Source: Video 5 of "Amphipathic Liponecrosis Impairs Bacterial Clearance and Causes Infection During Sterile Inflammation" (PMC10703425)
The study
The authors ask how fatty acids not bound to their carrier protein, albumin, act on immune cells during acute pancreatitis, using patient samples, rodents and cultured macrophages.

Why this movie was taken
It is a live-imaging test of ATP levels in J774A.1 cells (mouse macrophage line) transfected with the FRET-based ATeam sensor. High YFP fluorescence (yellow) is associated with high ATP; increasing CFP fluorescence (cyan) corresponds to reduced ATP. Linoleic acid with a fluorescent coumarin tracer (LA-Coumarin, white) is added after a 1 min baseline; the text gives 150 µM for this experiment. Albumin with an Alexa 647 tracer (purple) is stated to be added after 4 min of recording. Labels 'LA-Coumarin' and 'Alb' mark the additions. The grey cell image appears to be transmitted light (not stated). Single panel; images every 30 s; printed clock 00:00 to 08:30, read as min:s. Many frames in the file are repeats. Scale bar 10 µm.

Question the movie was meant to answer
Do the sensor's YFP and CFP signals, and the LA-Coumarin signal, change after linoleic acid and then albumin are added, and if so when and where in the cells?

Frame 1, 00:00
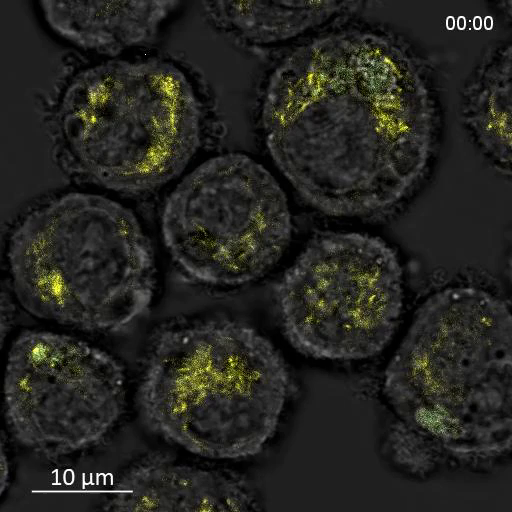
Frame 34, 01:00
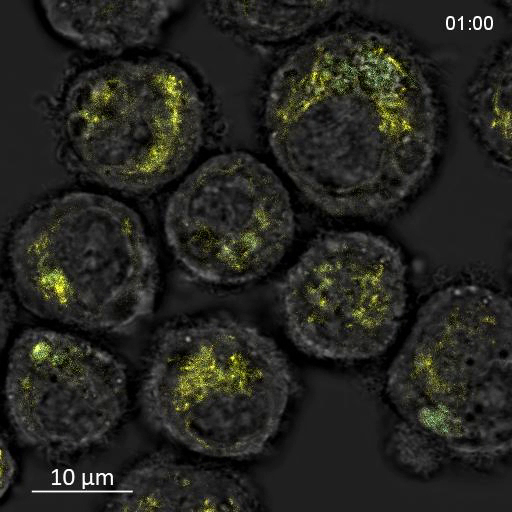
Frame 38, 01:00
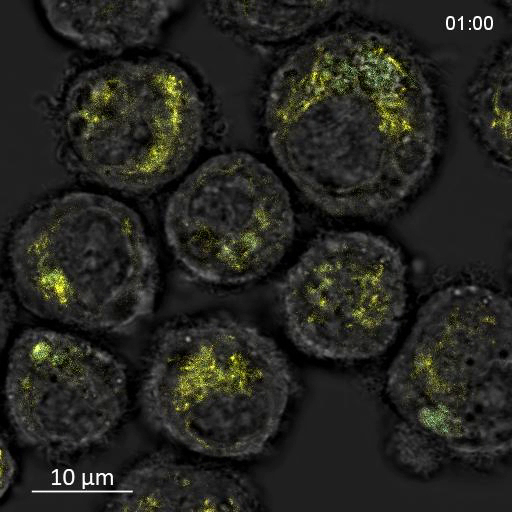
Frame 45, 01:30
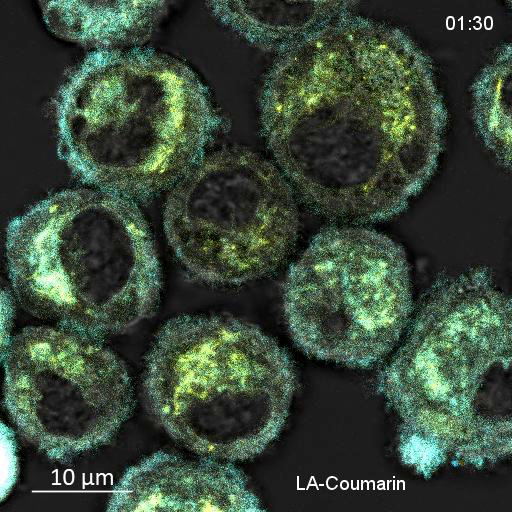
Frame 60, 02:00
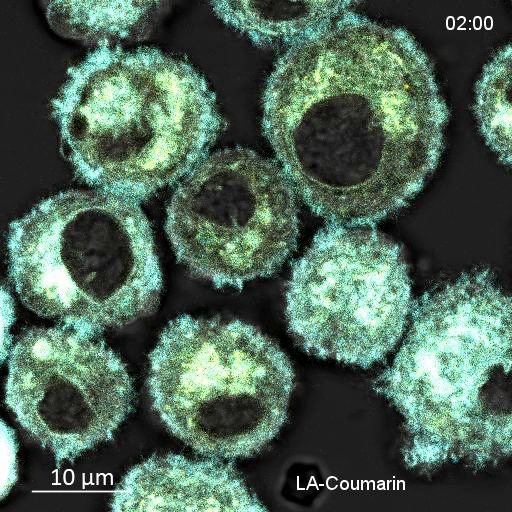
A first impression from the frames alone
Patches that were CFP-rich before any treatment end the movie more YFP-like than they began. Seen: the compact patch in the right-hand cell is CFP-rich from 00:00 to 01:00, is still CFP-rich at 05:00-06:00, and is yellowish from about 06:30 to 08:30. The lower-left patch shifts in the same direction, and the largest cell's patch loses its CFP look. Comparing baseline with the end avoids most of the tracer problem, since neither should carry much coumarin. This is opposite to ATP loss. Inference: sensor in acidic lysosomes may regain YFP if fatty acid or albumin treatment raises luminal pH, locally low ATP may rise, or CFP-range autofluorescence may bleach.

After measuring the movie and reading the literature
Cyan patches lose cyan; none gains yellow
Small patches in macrophages that looked cyan-green before treatment look yellower at the end (5 of 5 tracked patches here, 12 of 12 in the sister movie), but in none did yellow light rise above its starting level, so this is loss of cyan, most likely uneven fading or movement, and not a local gain in ATP.

The tests that would fix the cause cannot be run: the paper has no untreated or untransfected sensor movie, no raw channels and no lysosome label for this experiment.

What is seen is solid in direction and modest in size. Some macrophages contain patches that look cyan-green before any fatty acid is added; the paper's own stills show them in both sensor movies. I chose patches on the first exposure and followed them on total signal, so that cyan did not steer the tracking. In this movie the cyan share falls in 5 of 5 patches in three cells, against 2 of 20 yellow structures. In the oleic-acid movie it falls in 12 of 12 puncta, but also in 26 of 38 yellow structures. The right-hand patch is the clear case, from 0.30 to 0.06. The lower-left and largest cells are weaker, and a cruder whole-box measure hardly separates cyan from yellow there (0.35 vs 0.44 and 0.50 vs 0.44).

The proposed recovery of YFP is not there. Yellow ends above its starting level in 0 of 17 patches. The patches turn yellower because cyan goes faster. This argues against a local rise in ATP and against a simple rise in vesicle pH. The reader's third suggestion, fading CFP-range autofluorescence, is left.

Evidence for fading is mixed. In the oleic-acid movie cyan was already falling before treatment in 11 of 12 puncta, while yellow held, and cells were scanned at 405 nm every 30 s with overlapping filters. In the linoleic-acid movie only 2 of 5 patches fell in the same interval, so bleaching at that rate does not predict the later loss. Vesicle movement and cell rounding are visible and could produce part of the change. I give fading about 0.55, movement or focus 0.25, and a treatment-caused leak or loss of acidity 0.17. LysoTracker movies do not decide: the signal falls with linoleic acid but also in the control.

The paper reports general loss of CFP with albumin, and Fig. 3F plots one ratio that ends above baseline, opposite to the patches. The passages I found do not discuss the patches. Bleaching of both ATeam colours is known, as is bleachable lysosomal autofluorescence in microglia, though not with 405 nm there.

The useful outcome is a caution: the CFP signal at baseline is not one uniform sensor population, and it can fall without ATP rising. This applies to the two movies measured. A new biological response is not shown.

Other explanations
1. Movement or focus: CFP-rich vesicles leave the plane or mask and yellow structures remain (about 0.25). For: cells round up and the right patch changes shape; Video 6 puncta move between baseline exposures, and fixed-mask C dips at 04:00 and partly returns at 05:00. Against: the largest-cell cluster stays visible but less cyan; same direction in 17/17.
2. Fatty acid or albumin makes vesicles leak or lose acidity (about 0.17). For: in Video 5 the fall comes only after treatment (2/5 fall before it). Against: in Video 6 cyan falls before treatment in 11/12; a simple pH rise predicts YFP gain, seen in 0/17. LysoTracker is inconclusive: 99th percentile G-R falls 87 -> 44 in 16 min with LA (Video 8), but also 61 -> 31 from its peak in control Video 7, and Video 9 drops at the albumin step, when colours change.
3. Local ATP recovery (about 0.03): YFP gain in 0/17.
4. Residual coumarin adds cyan, so it works against the finding. Purple overlay can lower C in the marginal right-hand patch but lowers Y too; nuclei stay neutral.

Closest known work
Nearest opened: PMC7186936 (passages): ATeam in brain slices, donor and acceptor both decline, 'most likely due to bleaching', but the ratio stays stable. Same: fading of both colours. Differs: no patches with an unequal loss.
PMC10624656 (opened, passages): lysosomal lipofuscin-like autofluorescence in microglia, removable by photobleaching. Differs: brain tissue sections, 12 h bleaching, and not seen with 405 nm/450-50 at P90, which counts against carrying it over directly.
PMC8471286 (opened, passages): ATeam and other YFP sensors are pH-sensitive and need a null sensor. Differs: cytosolic acidosis.
PMC5607329 (abstract only): YFP is prone to bleaching and pH, the opposite bias. PMC6468510 (abstract only): bleed-through and variable autofluorescence compromise CFP-YFP FRET.
Left as new: only the description that baseline CFP-rich patches lose cyan in these two movies; no mechanism.

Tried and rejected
YFP gain: 0/17 patches. Bleaching from the baseline rate: supported in Video 6 (11/12), not in Video 5 (2/5), so my earlier 0.7 for fading is lowered to 0.55. Whole-box measure of cyan-richest pixels: weaker, reported above; it does not follow one structure. Half-life fits from 05:00: not used, coumarin remains. LysoTracker as a pH test: green-minus-max was confounded by overlay colours; G-R is inconclusive. First purple sample hit a cell; redone.

